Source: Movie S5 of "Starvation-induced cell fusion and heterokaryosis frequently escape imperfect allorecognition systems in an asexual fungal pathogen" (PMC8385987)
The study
The authors use live-cell imaging of fluorescently tagged strains of the plant-pathogenic fungus Verticillium dahliae to study fusion between spores or germlings, the fate of the fused cells and the behaviour of their nuclei. They also disrupt or delete core autophagy genes (atg8, atg1) to test what autophagy does in these processes.

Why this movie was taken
It follows nuclei in a hyphal compartment of an autophagy-deficient mutant, strain Ls.17 H1-mCherry Δatg8; a separate movie shows a hyphal compartment of the parent strain with autophagy intact. Red is mCherry-tagged histone H1, marking nuclei. The grey signal in the lower panel is probably calcofluor white, a stain for chitin in cell walls and septa (used in the related figure, but not stated for this movie). Upper panel: transmitted light; lower panel: fluorescence of the same field. The printed clock appears to be h:min, from 00:00 to 06:40, with 41 frames about 10 min apart. No scale bar is visible in the first and last frames.

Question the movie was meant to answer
In a hypha lacking atg8, how do the nuclei behave over several hours, and how many are in each compartment over time?

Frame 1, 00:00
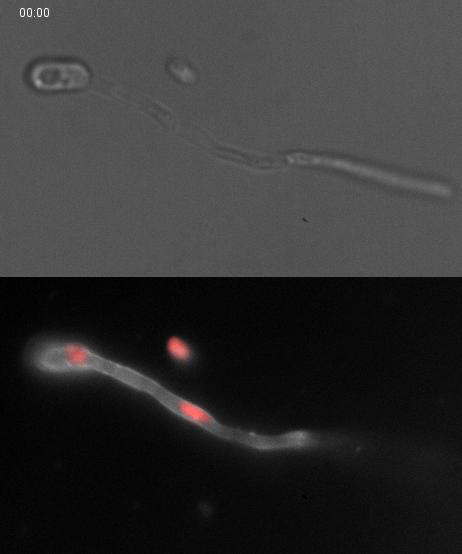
A Verticillium dahliae conidium has germinated, and its germ tube forms a young hypha. In this fungus almost every compartment holds one nucleus (PMC8139932); tip cells can briefly hold more until a new septum forms (PMC7762394). Nuclei divide, and chitin-containing septa, perforated by a pore, partition the daughters. Histone H1-mCherry marks chromatin, so it reports where each nucleus is and whether it divides, moves or breaks down. The wall signal, probably calcofluor-stained chitin, should reveal septa. Without Atg8, the ubiquitin-like protein that is attached to autophagosome membranes, the cell cannot build normal autophagosomes to deliver cargo to the vacuole. The experiment therefore probes whether autophagy helps set nuclear number, for example by removing surplus nuclei.

At the start, the germling has two visible nuclei: a rounder, dimmer one where the spore meets the germ tube, and a brighter one stretched along the tube's axis, as expected in a narrow hypha. They are probably sisters from an earlier mitosis. I see no septum between them, so they appear to share a compartment, though a very faint wall could be missed. Farther out, where the hypha begins to leave the focal plane, a wall-stained band crosses the tube and is probably a septum closing this compartment. Nuclei beyond it could be missed. A separate, ungerminated conidium nearby carries a single nucleus.

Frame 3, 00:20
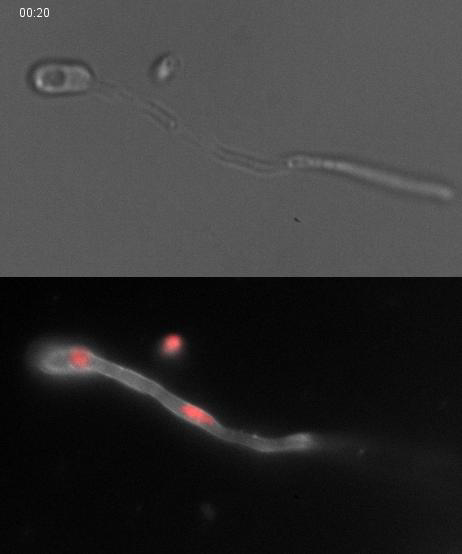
Both nuclei of the germling stay in interphase and hold their places over these 20 minutes. The H1-mCherry signal remains diffuse, with one rounded nucleus at the neck of the spore and one elongated nucleus in the germ tube. Neither condenses, splits or fades, and the distance between them hardly changes. Fungal mitosis often takes only minutes, so a division could begin and end between two frames, but it would leave an extra nucleus, and none appears in the part of the hypha in focus. The steady spacing suggests that the nuclei are held in place, probably by microtubules and motors, though a septum I cannot resolve could also separate them.

The wall stain shows no new cross-wall. The hypha's visible far end has not measurably advanced, so active extension is not shown. The neighbouring conidium turns freely, so it is probably loose and not fused to the hypha.

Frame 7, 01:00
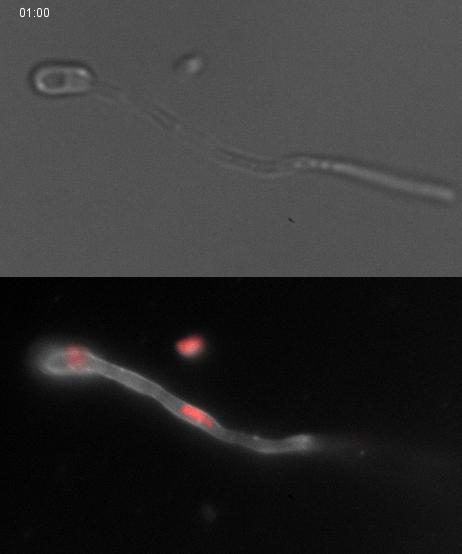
The germling holds both nuclei unchanged for another 40 minutes: neither divides, migrates along the hypha or breaks down. The H1-mCherry signal still shows one elongated nucleus in the tube and one rounder, dimmer nucleus at the spore neck. The neck nucleus's brightness rises and falls between frames, so its faintness now is not evidence of degradation.

Inside the spore, the round body beside this nucleus is probably a vacuole, where autophagy would normally deliver cargo. No histone signal builds up in it, but with both nuclei looking intact this cannot yet be credited to the loss of Atg8.

An hour without mitosis, a new septum or measurable advance of the visible far end suggests slow growth or a cell-cycle pause, perhaps from limited nutrients, although growth out of focus remains possible.

The loose conidium keeps tumbling. A second, strongly stained conidium drifts past without attaching, so no fusion changes the nuclear count.

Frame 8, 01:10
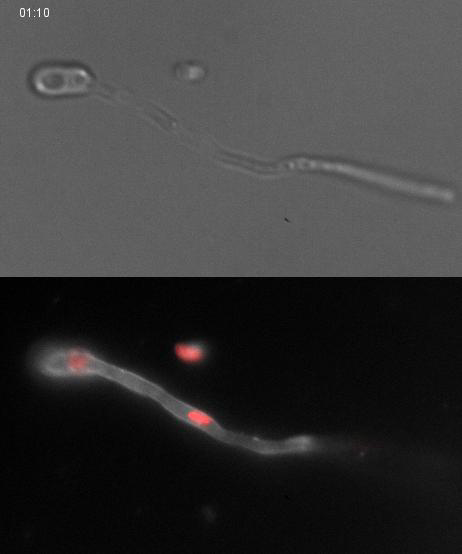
The nucleus in the germ tube has contracted along the hypha into a shorter, smooth-edged oval, the first clear change in either nucleus. Its H1-mCherry signal, patchy and stretched at 01:00, is now more even and concentrated, while its centre has hardly moved. Chromatin condensing as the nucleus enters mitosis could produce this within one 10-minute interval. A relaxation of the cytoskeletal pull that probably keeps the nucleus elongated would also shorten it, and a small tilt or focus shift could contribute. Two separating chromatin masses in the next frames would support mitosis; a return to the stretched form would argue against it.

The neck nucleus stays round, dim and diffuse, so any mitotic entry is not shared by both nuclei. That would fit separate compartments or independent nuclear cycles, but I still see no septum between them. The visible count remains two, with no sign of nuclear breakdown.

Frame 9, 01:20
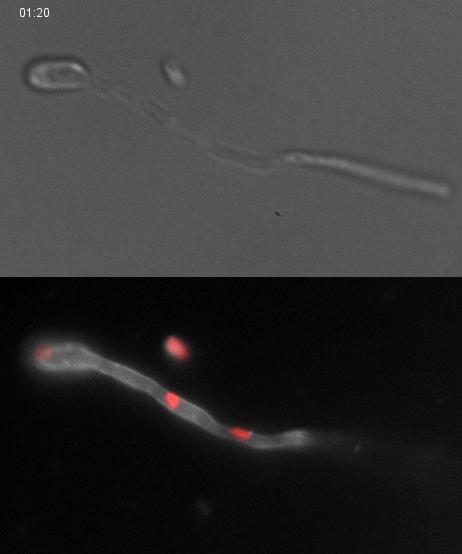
The germ-tube nucleus has most probably completed mitosis, raising the germling's visible count from two nuclei to three. Two bright H1-mCherry bodies now lie on either side of the single oval's former position, about three nuclear lengths apart, which supports reading the shortening at 01:10 as mitotic entry. Anaphase itself fell between frames. The spindle and then cytoplasmic microtubules and motors probably drove the sisters apart. The daughter nearer the spore is compact, while the distal one has travelled farther and is stretched along the hypha, perhaps by that pulling. A nucleus arriving from the out-of-focus hypha, or division of the spore nucleus, is possible but less economical.

The spore nucleus has meanwhile moved from the neck to the spore's far end. The probable vacuole has also rearranged, so it may have helped displace the nucleus.

No septum is visible between the new sisters yet, so they probably still share cytoplasm. This division shows that loss of Atg8 does not prevent mitosis here.

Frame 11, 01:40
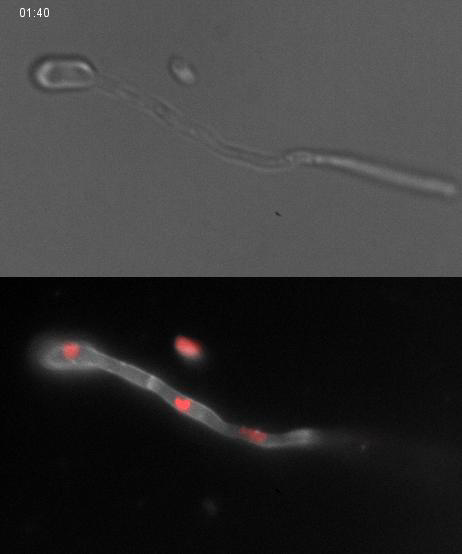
The germling is building a cross-wall between the spore nucleus and the two germ-tube nuclei: a trace of wall stain is detectable at 01:30, within about 10 minutes of the pair's appearance, and by 01:40 a clear band spans the tube on the spore side of the nearer nucleus. Septa form when an actin ring guides chitin synthesis inward. A central pore may remain, so complete isolation is not shown. Atg8 is evidently not required for septum deposition.

The septum's position does not match the presumed division, because it lies outside the space between the sisters, well to the spore side of where their mother sat. The neck nucleus could instead have divided and sent one daughter into the tube, but the H1-mCherry totals speak against that. At 01:30 and 01:40 the tube pair together carries only about 1.1 times the signal of the single tube nucleus at 01:00, and the spore nucleus has kept its own. So the tube nucleus most probably divided, within the limits of focus, and the septum may be separating the spore nucleus from the tube lineage. The two tube nuclei have no visible wall between them and probably share a compartment.

The spore nucleus has drifted back to mid-spore. The distal tube nucleus has become dimmer and more diffuse over two frames, perhaps through post-mitotic decondensation or defocus, while its neighbour stays bright. All three persist.

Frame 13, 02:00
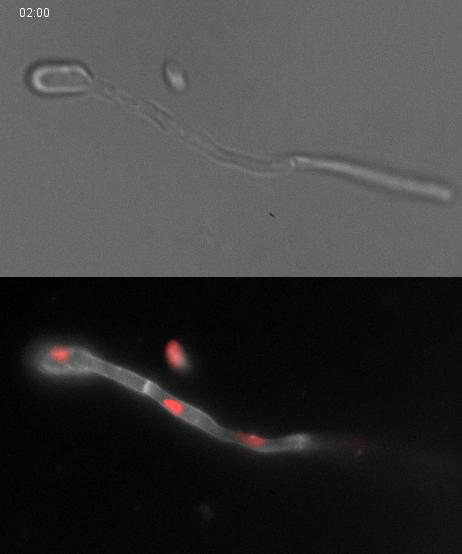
The germling is consolidating its new cross-wall: the septum stains more strongly and sharply than at 01:40, as expected if chitin synthases are still adding material. Stain and focus are not calibrated, so closure of the septum, or of its pore, is not shown. The two tube nuclei stay on its distal side and the spore nucleus on the other.

The nearer tube nucleus has relaxed from a compact, notched body into a smooth oval along the hypha, consistent with a daughter re-forming an interphase nucleus. Its distal partner stays dim and stretched but no longer fades progressively, so nothing indicates breakdown.

The wall-stained band beyond the distal nucleus has not changed since 00:00. If it is a septum rather than a bend in the wall, it predates the division and, with the new cross-wall, now encloses a two-nucleus compartment. Beyond it, a faint H1-mCherry haze may be a defocused nucleus of the next compartment, so three is a minimum count for the hypha. A haze was also just detectable at this spot at 01:10, before the pair appeared, so that nucleus probably did not move in to become one of the pair. Nuclei rarely pass septal pores in this fungus (PMC7762394).

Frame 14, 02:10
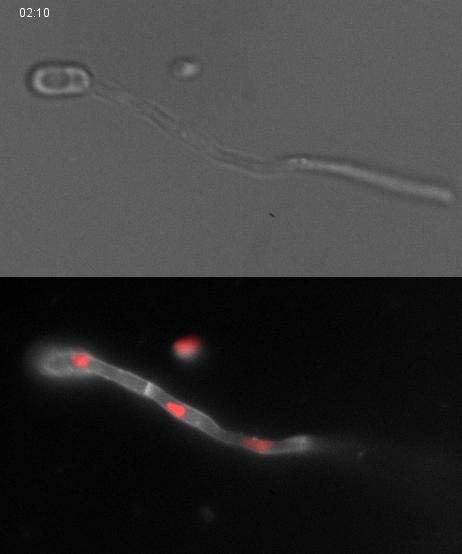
The spore nucleus has travelled back from mid-spore to the neck within 10 minutes, while the two tube nuclei beyond the septum have hardly moved. This is its third relocation since 01:20, so it is mobile within its own compartment. Microtubule motors could carry it, but the spore's contents have changed too: a large rounded body, probably a vacuole, now fills mid-spore where the nucleus had been, with a smaller body by the neck. Vacuole swelling or rearrangement may therefore have pushed the nucleus aside, though the reverse order is possible. The nucleus stays rounded and single, so this looks like movement rather than division.

The septum remains in place, and the tube nuclei remain separate and intact. The distal one is still dim and stretched, with no further loss of H1-mCherry signal.

The faint haze beyond the distal band is not detectable now. It had shown only intermittently, at one spot, as an out-of-focus nucleus near the detection limit might, so its absence here does not mean a nucleus was lost. Three remains the supported count up to the band.

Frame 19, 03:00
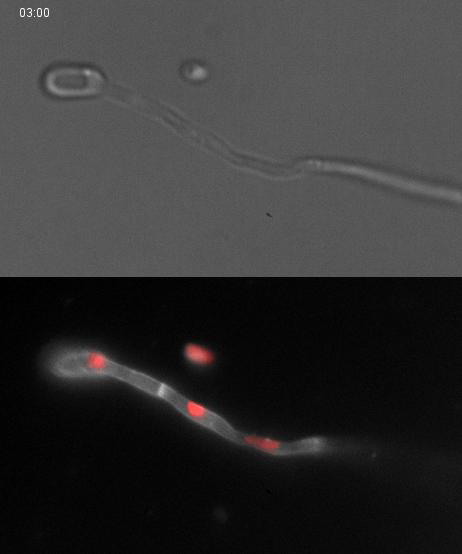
The tube nucleus nearer the septum has become mobile: it edges toward the cross-wall by 02:40, moves about one nuclear length away by 02:50, then returns part-way. Such back-and-forth travel suggests opposing pulls, probably from microtubule motors, rather than a fixed anchor. The distal nucleus stays stretched and has shifted slightly toward the spore, so the two now lie closer together. With no wall visible between them, they still appear to share a compartment.

The spore nucleus's H1-mCherry signal fades strongly from 02:20 to 02:40, then recovers near the neck by 03:00. This rapid reversal argues against breakdown. The nucleus probably moved out of focus, perhaps displaced by the large, probable vacuole, which rearranges over the same period.

No division, nuclear loss or new septum appears, so the count remains one plus two. That persistence fits impaired nuclear removal without Atg8, but equally two healthy nuclei not targeted for removal. The distal hypha leaves view because the germling drifts, so this is not evidence of tip growth.

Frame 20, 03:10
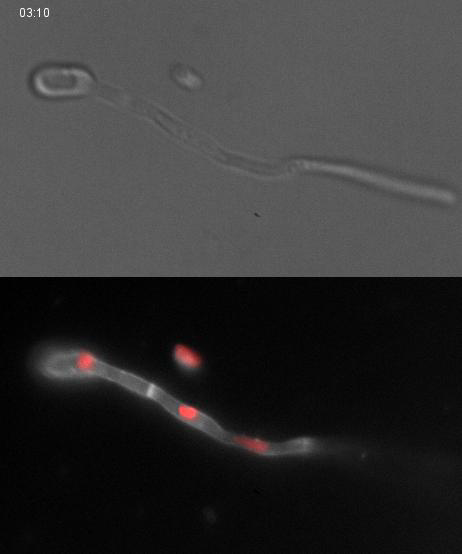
The tube nucleus nearer the septum has slowed and settled. It moves only about an eighth of its length farther from the cross-wall and changes from a blunt, angled body to a smoother oval along the hypha. A small step like this fits a nucleus held between opposing pulls, probably from microtubules and motors, although a slight rotation could account for much of the change. It is now slightly closer to the stretched distal nucleus, which keeps its place relative to the hyphal wall.

The spore nucleus stays at the neck with its H1-mCherry signal still recovered, which further supports focus loss, not breakdown, at 02:40. The count remains one nucleus on the spore side and two beyond the septum.

Drift brings the rounded far end of the hypha back into view. It lies about where the drift alone would place it, so tip extension over these 10 minutes is not shown.

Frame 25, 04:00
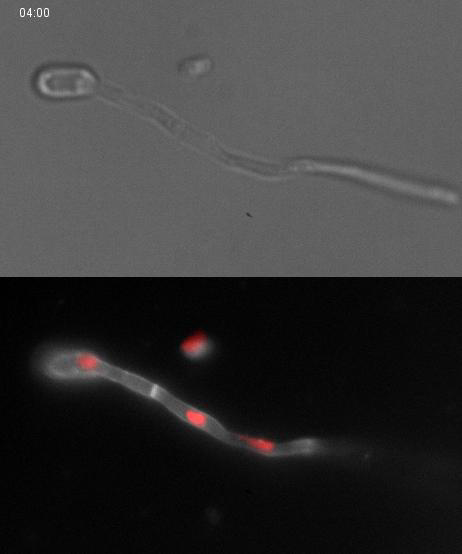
The two tube nuclei are being repositioned and reshaped within what is probably one shared compartment, with no division or loss in 50 minutes. The nearer nucleus shifts roughly a third of its length away from the septum, mostly between 03:30 and 03:40, and stays there as a compact oval, so the gap between the two narrows slightly.

The distal nucleus barely travels but becomes tadpole-shaped: most of its H1-mCherry signal gathers at the distal end, and a thin tail points back toward the spore through the narrower part of the hypha. Microtubules pulling on one end, or squeezing between the wall and a vacuole, could produce this. Its signal is also brighter than at 03:10, which supports earlier dimming from defocus or chromatin spreading rather than degradation.

The spore nucleus flickers but remains at the neck. The septum and the distal stained band both persist, so the count stays at one plus two, although neither tube nucleus has yet been shown to be a target for removal.

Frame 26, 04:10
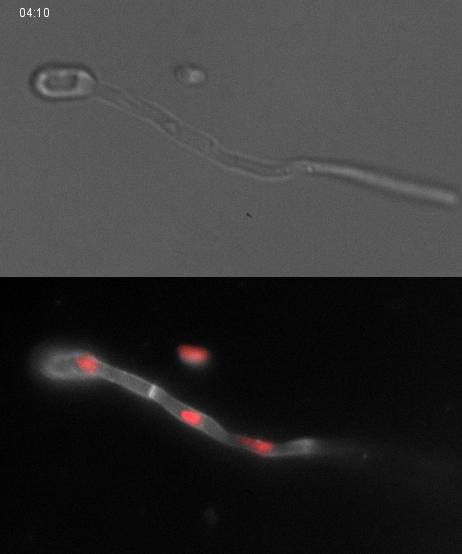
The germling keeps its one-plus-two arrangement, with only small nuclear adjustments. The tube nucleus nearer the septum moves back toward the cross-wall by about a sixth of its length, reversing part of its earlier shift and slightly widening the gap to its distal partner. This modest reversal fits the back-and-forth positioning seen since 02:40, probably from competing microtubule-based pulls, although a step this small could also come from cytoplasmic movement.

The distal nucleus's thin tail has filled out without getting shorter, while its main H1-mCherry mass stays in place at the distal end. The tail therefore looks like a reversible deformation of one nucleus, with chromatin probably flowing back into it as a squeeze eases. Nothing has pinched off, which weakens any reading of the tail as fragmentation or the start of a division.

The spore nucleus remains at the neck and the septum is unchanged. Both tube nuclei persist nearly three hours after they first appeared as a pair, but that persistence alone does not show that Atg8 would have removed one.

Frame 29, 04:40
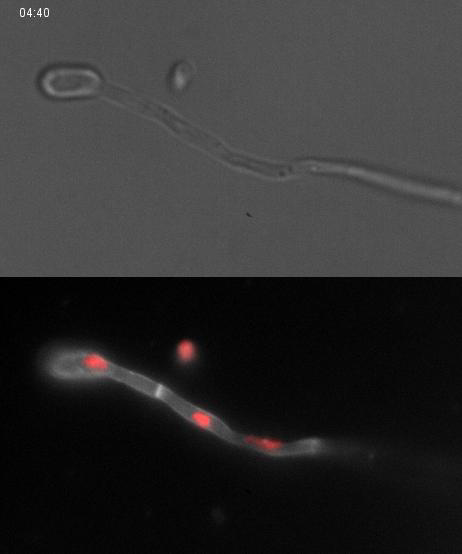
The germling keeps one nucleus on the spore side of the septum and two beyond it, while the distal tube nucleus makes an excursion toward the spore and back. It begins to slide by 04:20, when its H1-mCherry signal spreads almost evenly along a spindle shape. By 04:30 it lies about a third of its length nearer the spore, its leading tail reaching into the narrow part of the tube, and by 04:40 it has returned to about its former place. The whole body moves, so this is transport as well as deformation, probably by microtubule pulls, perhaps with squeezing by a vacuole. The chromatin stays continuous, so it is not fragmenting.

The nearer nucleus stays almost still until 04:30, when it looks broader and pressed toward one side wall. By 04:40 it is compact again and about a quarter of its length farther from the septum, more than undoing its previous step. It remains brighter and more compact than its partner, so nuclei sharing what is probably one compartment can hold different shapes or chromatin densities.

The spore nucleus dims, then sharpens at the neck, as in earlier probable focus changes. Without division or loss, these frames do not test whether autophagy would remove a nucleus.

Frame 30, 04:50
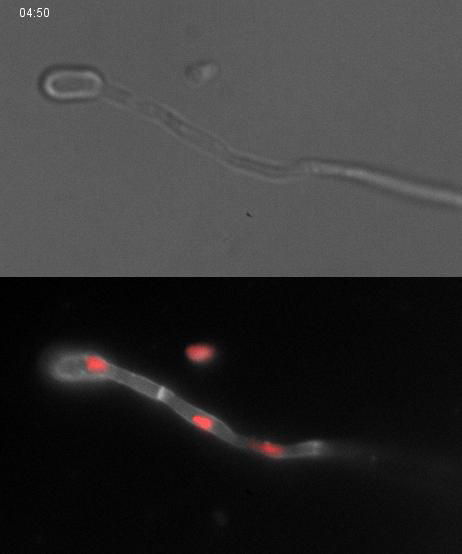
The germling's nuclei hold station over these 10 minutes: one stays on the spore side of the septum and two beyond it, about three and a half hours after the tube pair appeared. Once the germling's slight drift is allowed for, the spore nucleus and the nearer tube nucleus have barely moved relative to the cross-wall. The nearer nucleus is only a little more elongated along the hypha, within its usual range of reshaping.

The distal nucleus again concentrates its H1-mCherry signal in a plump mass at its distal end, with a fainter tail toward the spore. This continues the reversible reshaping already seen, probably from microtubule pulls or squeezing in the narrow tube. No chromatin fragment separates, so a dimmer tail alone does not indicate degradation.

Neither tube nucleus shows mitotic condensation, and no wall appears between them. The shared two-nucleus state therefore looks stable, though this cannot show what Atg8 would have changed.

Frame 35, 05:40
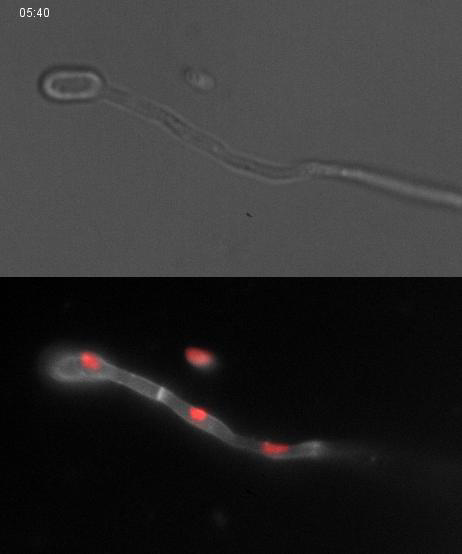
The germling keeps one nucleus on the spore side of the septum and two beyond it, but both tube nuclei shift. The nearer one holds its distance from the cross-wall until 05:20, jumps about half its length toward it by 05:30, then slips back slightly. A long hold followed by one quick step fits a brief imbalance between opposing pulls, probably from microtubule motors, although cytoplasmic movement could contribute. This nucleus now lies against one side wall, with a compact H1-mCherry mass and a dim fringe across the tube. Tilt or uneven chromatin could explain that. Shortening preceded the presumed division at 01:20, but similar compaction has since reversed, so it is not evidence of mitosis alone.

The distal nucleus advances toward the distal stained band by 05:10, about a third of its length beyond its 04:50 position, and slides most of the way back by 05:20 while its neighbour stays still. The two are therefore moved independently. By 05:40 it has drawn in its tail and become a shorter, more even body, further supporting reversible deformation.

The spore nucleus shifts slightly from the neck into the spore. With both tube nuclei intact more than four hours after they first appeared, shared occupancy is durable here, whatever Atg8's role.

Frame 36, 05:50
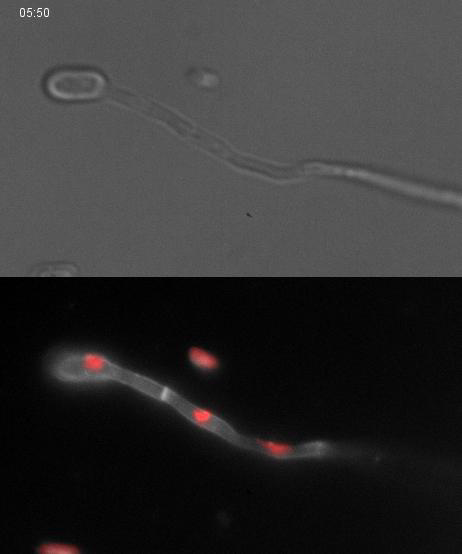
The germling's distal tube nucleus is being drawn out again while the other two hold their places. Its distal end keeps its position in the hypha, but its spore-facing end extends into a dim, tapered H1-mCherry tail toward the narrow part of the tube, making the nucleus only about a tenth longer. The tail lay on this side before, so a force probably acts repeatedly on that end, perhaps microtubule motors, or squeezing beside a vacuole. The chromatin stays continuous, so this is still deformation, not fragmentation or division.

The nearer nucleus stays put relative to the septum after its 05:30 step, compact against the wall with a dim fringe. It has not divided, so its compaction still does not point to mitosis.

The spore nucleus looks rounder and softer, within its usual focus changes. Another H1-mCherry-bearing conidium drifts in well away from the hypha, without contact. The count remains one plus two.

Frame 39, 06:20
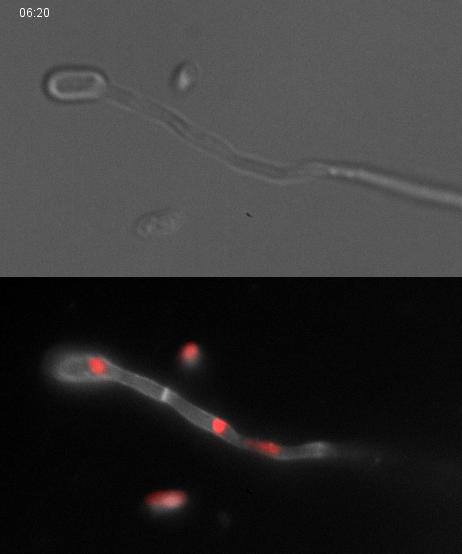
The germling's two tube nuclei are converging within what is probably their shared compartment. Mostly by 06:00, the nearer nucleus moves away from the septum while its distal partner slides back toward the spore by about a third of its length. The nearer nucleus then slows and settles, about one nuclear length from its starting point, leaving less than half the earlier gap. Movement in opposite directions is hard to explain by simple bulk cytoplasmic flow. It better fits separate pulls, probably from microtubule motors, or vacuoles pushing from either side.

The nearer nucleus is wedge-shaped during the fast phase and compact once it slows, consistent with deformation under force. The distal nucleus, whose far end had seemed fixed, now shifts bodily, then draws out its spore-facing tail again.

Their H1-mCherry masses remain separate, so the nuclei have not fused, and neither divides or breaks down. The spore nucleus stays near the neck behind the unchanged septum, and passing conidia make no contact. The count remains one plus two, about five hours after the pair appeared.

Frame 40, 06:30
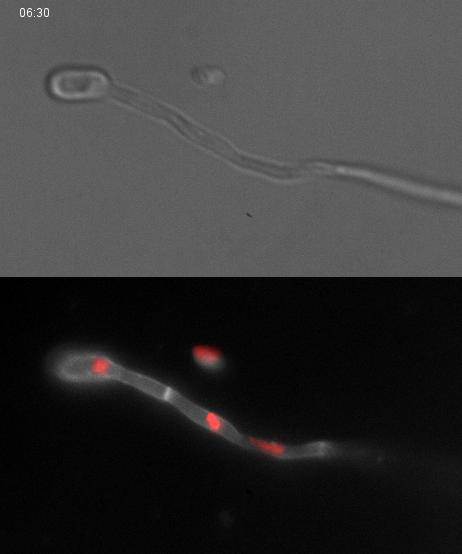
The convergence of the germling's two tube nuclei has partly reversed, because the nearer one has moved back toward the septum by about half its length while its partner has stayed put. With drift allowed for, the gap between them widens again. Movement of one nucleus alone within what is probably a shared compartment fits independent forces on each, most likely from microtubule motors, better than bulk cytoplasmic flow. It also shows that the earlier approach was not the start of a stable pairing.

The moving nucleus changes from compact to a bright oval lying obliquely across the tube, probably by deformation or rotation under load. Its H1-mCherry mass stays single, so this is not division. The distal nucleus is still drawn out toward the spore, with its signal spread more evenly into the tail and no fragment released.

The spore nucleus holds near the neck behind the unchanged septum. The count remains one plus two, with no sign of nuclear breakdown.

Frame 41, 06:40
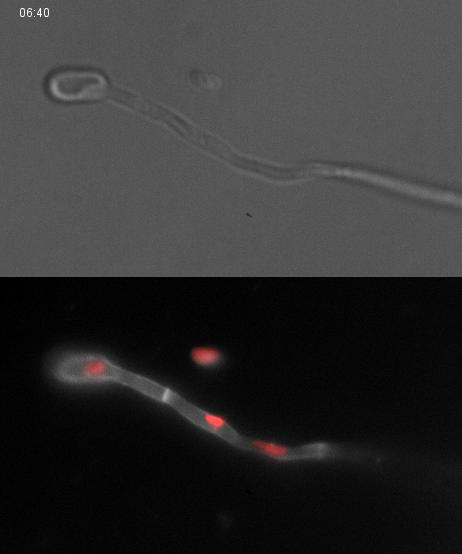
The germling ends the movie with two separate nuclei in what is probably one compartment, 5 h 20 min after the pair appeared, and one on the spore side of the septum. The nearer tube nucleus swings from lying obliquely across the hypha to lying along one side wall, with a small H1-mCherry bulge toward the opposite wall. That fits rotation or deformation under load, probably from microtubule motors. With drift allowed for, both tube nuclei otherwise stay within about a tenth of their length of where they were, too little to say what moves them.

The spore nucleus eases inward from the neck and dims as the probable vacuole changes shape, within its usual range.

The second stained band, present since 00:00, has persisted, strengthening its reading as the septum closing this compartment. Its lasting binucleate state shows that neither nucleus was eliminated without Atg8. In the companion movie of the parent strain, by contrast, a compact nucleus in the spore's compartment is gone about 80 minutes after it first stands out, and H1-mCherry then fills the spore diffusely. The difference fits autophagy normally removing a surplus nucleus, though it rests on one hypha of each strain.

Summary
A *Verticillium dahliae* germling without Atg8 went from two visible nuclei to three, added a cross-wall, and then kept two nuclei in one compartment. Fungal hyphae extend, divide their nuclei and partition them with septa; H1-mCherry tracks the chromatin here, and the wall stain tracks the septa.

From 00:00 to 01:00, one nucleus sat at the spore neck and one in the tube. The tube nucleus shortened at 01:10, and two bodies flanked its position at 01:20, so it most probably divided, although anaphase fell between frames. At 01:30 and 01:40 the pair together held about 1.1 times the H1 signal of the single nucleus at 01:00, as expected of its daughters. A septum between the spore nucleus and the tube pair was just detectable at 01:30, clear by 01:40, and then stained more strongly.

Until 06:40 all three nuclei persisted. The tube nuclei shifted back and forth, often independently, probably driven by microtubule motors, and the distal one repeatedly drew out and retracted a tail. They converged by 06:20, then partly separated without fusing. I saw no second division and no nuclear breakdown. The visible far end did not advance measurably while it was in view.

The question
From 01:40 to 06:40 the spore side holds one nucleus and the tube beyond the septum holds two, which move and change shape but are not lost; 01:40, 03:10, 05:40 and 06:40 show this. The distal boundary is less certain: its stained band is present unchanged from 00:00, so if it is a septum it predates the division. Nuclei in the out-of-focus hypha beyond it could be missed.

Two nuclei persisting for five hours fits autophagy normally removing the surplus one. In the companion parent-strain movie, described as a division followed by loss of one daughter, the compact daughter is gone within about 80 minutes and its H1 signal spreads through the spore. In *Aspergillus oryzae*, hyphae lacking Atg8 also hold more nuclei (PMC3004950). However, each strain is represented here by one hypha, and degradation of a second nucleus in fused *V. dahliae* cells can be delayed or not seen at all (PMC8139932), so these movies alone do not prove the cause.

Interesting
1. The septum formed on the spore side of both tube nuclei, not between the presumed sisters. In *V. dahliae*, dividing tip cells hold extra nuclei only until the new septum forms (PMC7762394), yet here the septum left two together. It may have been completing the separation of the spore nucleus from the tube lineage. I am sure of the position but not the cause. Imaging every minute with tagged tubulin, actin and H1, in mutant and parent, would test this.

2. Only one nucleus appeared to divide, before any wall was visible between it and the spore nucleus, whose H1 signal stayed about the same. Nuclear cycles might be independent within shared cytoplasm. My confidence is moderate, since a faint septum could have been missed. A cell-cycle reporter plus photoactivated cytoplasmic protein would show both cycle state and connection.

3. The two tube nuclei behave differently: the nearer is usually compact, while the distal one stretches and recovers. Local forces or tube width could explain this, or the nuclei may differ in state. The difference is clear, the cause speculative. Microtubule depolymerization, a vacuole dye and a nuclear-envelope marker would separate these possibilities.

